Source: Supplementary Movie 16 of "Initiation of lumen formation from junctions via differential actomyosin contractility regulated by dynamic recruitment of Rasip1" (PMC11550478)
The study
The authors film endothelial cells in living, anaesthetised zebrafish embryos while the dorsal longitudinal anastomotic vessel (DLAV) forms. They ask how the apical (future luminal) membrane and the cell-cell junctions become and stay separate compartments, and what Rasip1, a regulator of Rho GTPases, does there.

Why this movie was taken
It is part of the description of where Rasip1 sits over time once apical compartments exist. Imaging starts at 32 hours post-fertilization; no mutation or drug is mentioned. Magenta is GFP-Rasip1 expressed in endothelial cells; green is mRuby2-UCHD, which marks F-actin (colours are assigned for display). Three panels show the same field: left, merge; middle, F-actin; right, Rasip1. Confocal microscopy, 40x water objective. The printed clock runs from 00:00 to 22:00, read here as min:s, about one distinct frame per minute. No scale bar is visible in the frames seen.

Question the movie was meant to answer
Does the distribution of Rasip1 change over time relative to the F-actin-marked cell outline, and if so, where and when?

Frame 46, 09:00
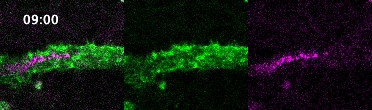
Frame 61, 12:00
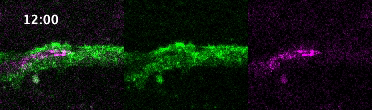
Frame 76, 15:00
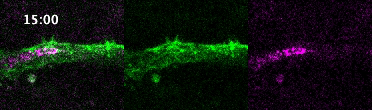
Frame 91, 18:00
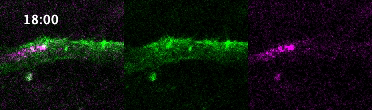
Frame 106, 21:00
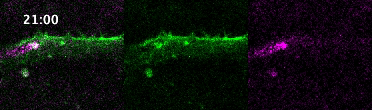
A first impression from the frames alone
The Rasip1 front withdraws, condenses, and stops beside a dorsal actin-rich tuft that stays in place. Seen: the Rasip1 tip falls back toward the round body, mostly between about 14:00 and 19:00, then holds its distance from it until 22:00 as a dense cluster. The dorsal actin swelling with filopodia keeps a roughly constant distance from the round body from 12:00 on. At 12:00 the swelling sits over the middle of the Rasip1 band; by 18:00-22:00 the tip lies beneath it or just behind it. Inference: the retreat may end at a fixed structure, such as a cell border, a junctional ring or a change of cell, instead of running down gradually. Known: the authors describe relocation of Rasip1 from apical domains to junctions, which a stop at a junction would fit. The earlier notes did not link the stopping point to the dorsal tuft. A tilt of the cord could produce part of the retreat, but would not obviously produce brightening followed by a plateau.

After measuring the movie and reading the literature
Shrinking Rasip1 zone slows beneath an actin tuft
In one filmed fish vessel, the zone marked by the protein Rasip1 shrinks back and brightens at its end, as the paper already reports, then slows near a tuft of surface spikes, which may be coincidence.

As a vessel lumen begins to form, two endothelial cells share an apical patch bounded by a junctional ring. Here Rasip1 fills such a compartment as a streak in an actin-marked cord. The first reader proposed that the end of the streak withdraws, condenses and stops beside a fixed dorsal tuft. Everything below concerns one retreat in one cord; no junction marker, myosin marker or z-stack is available, so the cause is untested.

Withdrawal is real. Distance to the round body falls from 32 px at 13 min to 15 px at 19 min, then stays at 14-15 px. Models that level off beat a straight line, but a smooth curve does about as well as an abrupt plateau. Measured from an inner actin spot the end still creeps at -0.85 px/min. 'Slows sharply' holds; 'stops' does not. Earlier the end also fell back and returned (9-11 min), unless that is fit noise.

Condensation is real: terminal Rasip1 nearly doubles while the region behind dims. Tilt, drift and fading contribute to the dimming, but do not readily explain the brightening.

The tuft is the weak link. The end finishes about 1 px from it, but the tuft drifts and fades, and 8% of positions would score as well. Of five other movies, none shows a retreat ending at a tuft. One, Movie 17, has a stationary Rasip1 cluster under a dorsal actin peak (11% by chance). Movie 13 leans against a link between dorsal protrusions and ring ends, weakly.

An actin maximum sits at the Rasip1 end in 11 of 11 images from 12 to 22 min, before and after the end reaches the tuft, but in only 4 of 12 earlier images. Simple bleed-through predicts too little signal, though some overlap is possible. I infer a ring end being drawn in, with actin building up as it constricts; this is not shown.

The paper already reports the episode. Fig. 6F marks the former compartment and Rasip1 at constricting junctions, Fig. 9A draws it, and Fig. S6C shows actin along junctions in wild type. The same group describes ring constrictions, and actin-rich ring ends are known. What remains new is the slowing after 19 min and one coincidence with a tuft.

Deciding test: several retreats with Rasip1 plus cadherin or ZO-1, original stacks, and blind comparison of stopping points with tufts.

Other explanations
(1) Fixed stopping structure (cell border, tricellular point, second junction) marked by the tuft: about 12%. For: levelling off and final tip-tuft distance near 0 px; Movie 17 cluster under a lasting dorsal actin peak. Against: the tuft drifts and fades; a strong tuft about 12 px ahead of the tip at 0-7 min had no such role; chance 8-11% per movie; the actin maximum was already at the end before it reached the tuft. In Movie 13 a dorsal protrusion lies about 20-25 px from the far end of the Cdh5 ring in the last five or six sampled images, but my detector jumped to another feature earlier and the ring end is close to the frame edge, so this is weak.
(2) Tilt, focus change or leaving the field: about 15% as main cause, more as a contributor. For: cord rises about 20 px, body moves 17 px left, total Rasip1 and mean actin fall, left-hand actin fades; the fall in Rasip1 behind the tip could be partly this. Against: the tip brightens while the rest falls, and the distance shrinks against two references. Projection type for this movie is not stated in the passages read.
(3) Body moving on its own: the retreat survives the spot reference, the full halt does not.
(4) Rasip1 gathered with clustered apical membrane: authors report Podxl1 does not move likewise; not testable here. Remainder about 3%.

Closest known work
Nearest: the source paper PMC11550478 (opened): same event, same retreat and enrichment. Left over as new: slowing at 19-22 min and the tuft coincidence, each n = 1. PMC11564304 (opened, passages): same group and vessel; rings show oscillatory local constriction, immature rings constrict and collapse, Heg1-GFP enriches at constricting junctions beside UCHD; no tuft in the passages read. PMC6119192 (opened, passages): F-actin and VE-cadherin junction-based lamellipodia at distal poles of DLAV rings, so actin at a ring end is ordinary; those protrude along the vessel axis during elongation, not over a retreating Rasip1 end. PMC8380458 (opened, passages): Rasip1 apical first, junctional later in fixed DLAV; collapsed compartments in mutants. PMC4733052 (abstract only): HEG1 binds Rasip1 and is needed for its junctional location.

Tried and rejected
Fixed-threshold tips jumped between speckles; replaced by an edge fit. Phase correlation of the right-hand cord gave -4.9 px against -17 px for the body; that cord has few features along x, so not used, but it is a disagreement between references. The automatic swelling finder jumped before about 10 min, so tuft statistics cover 12-22 min only. Simple bleed-through was tested and is too small by about a third or more, not wholly excluded. Movie 18: the far Rasip1 end lies about 10 px beyond a dorsal protrusion and closes to 1 px as signal dims; not counted, because it is a threshold on a fading signal. Movie 13 protrusion finder was unreliable in most of the earlier samples. Images within one movie are correlated, so p values and AIC are descriptive.

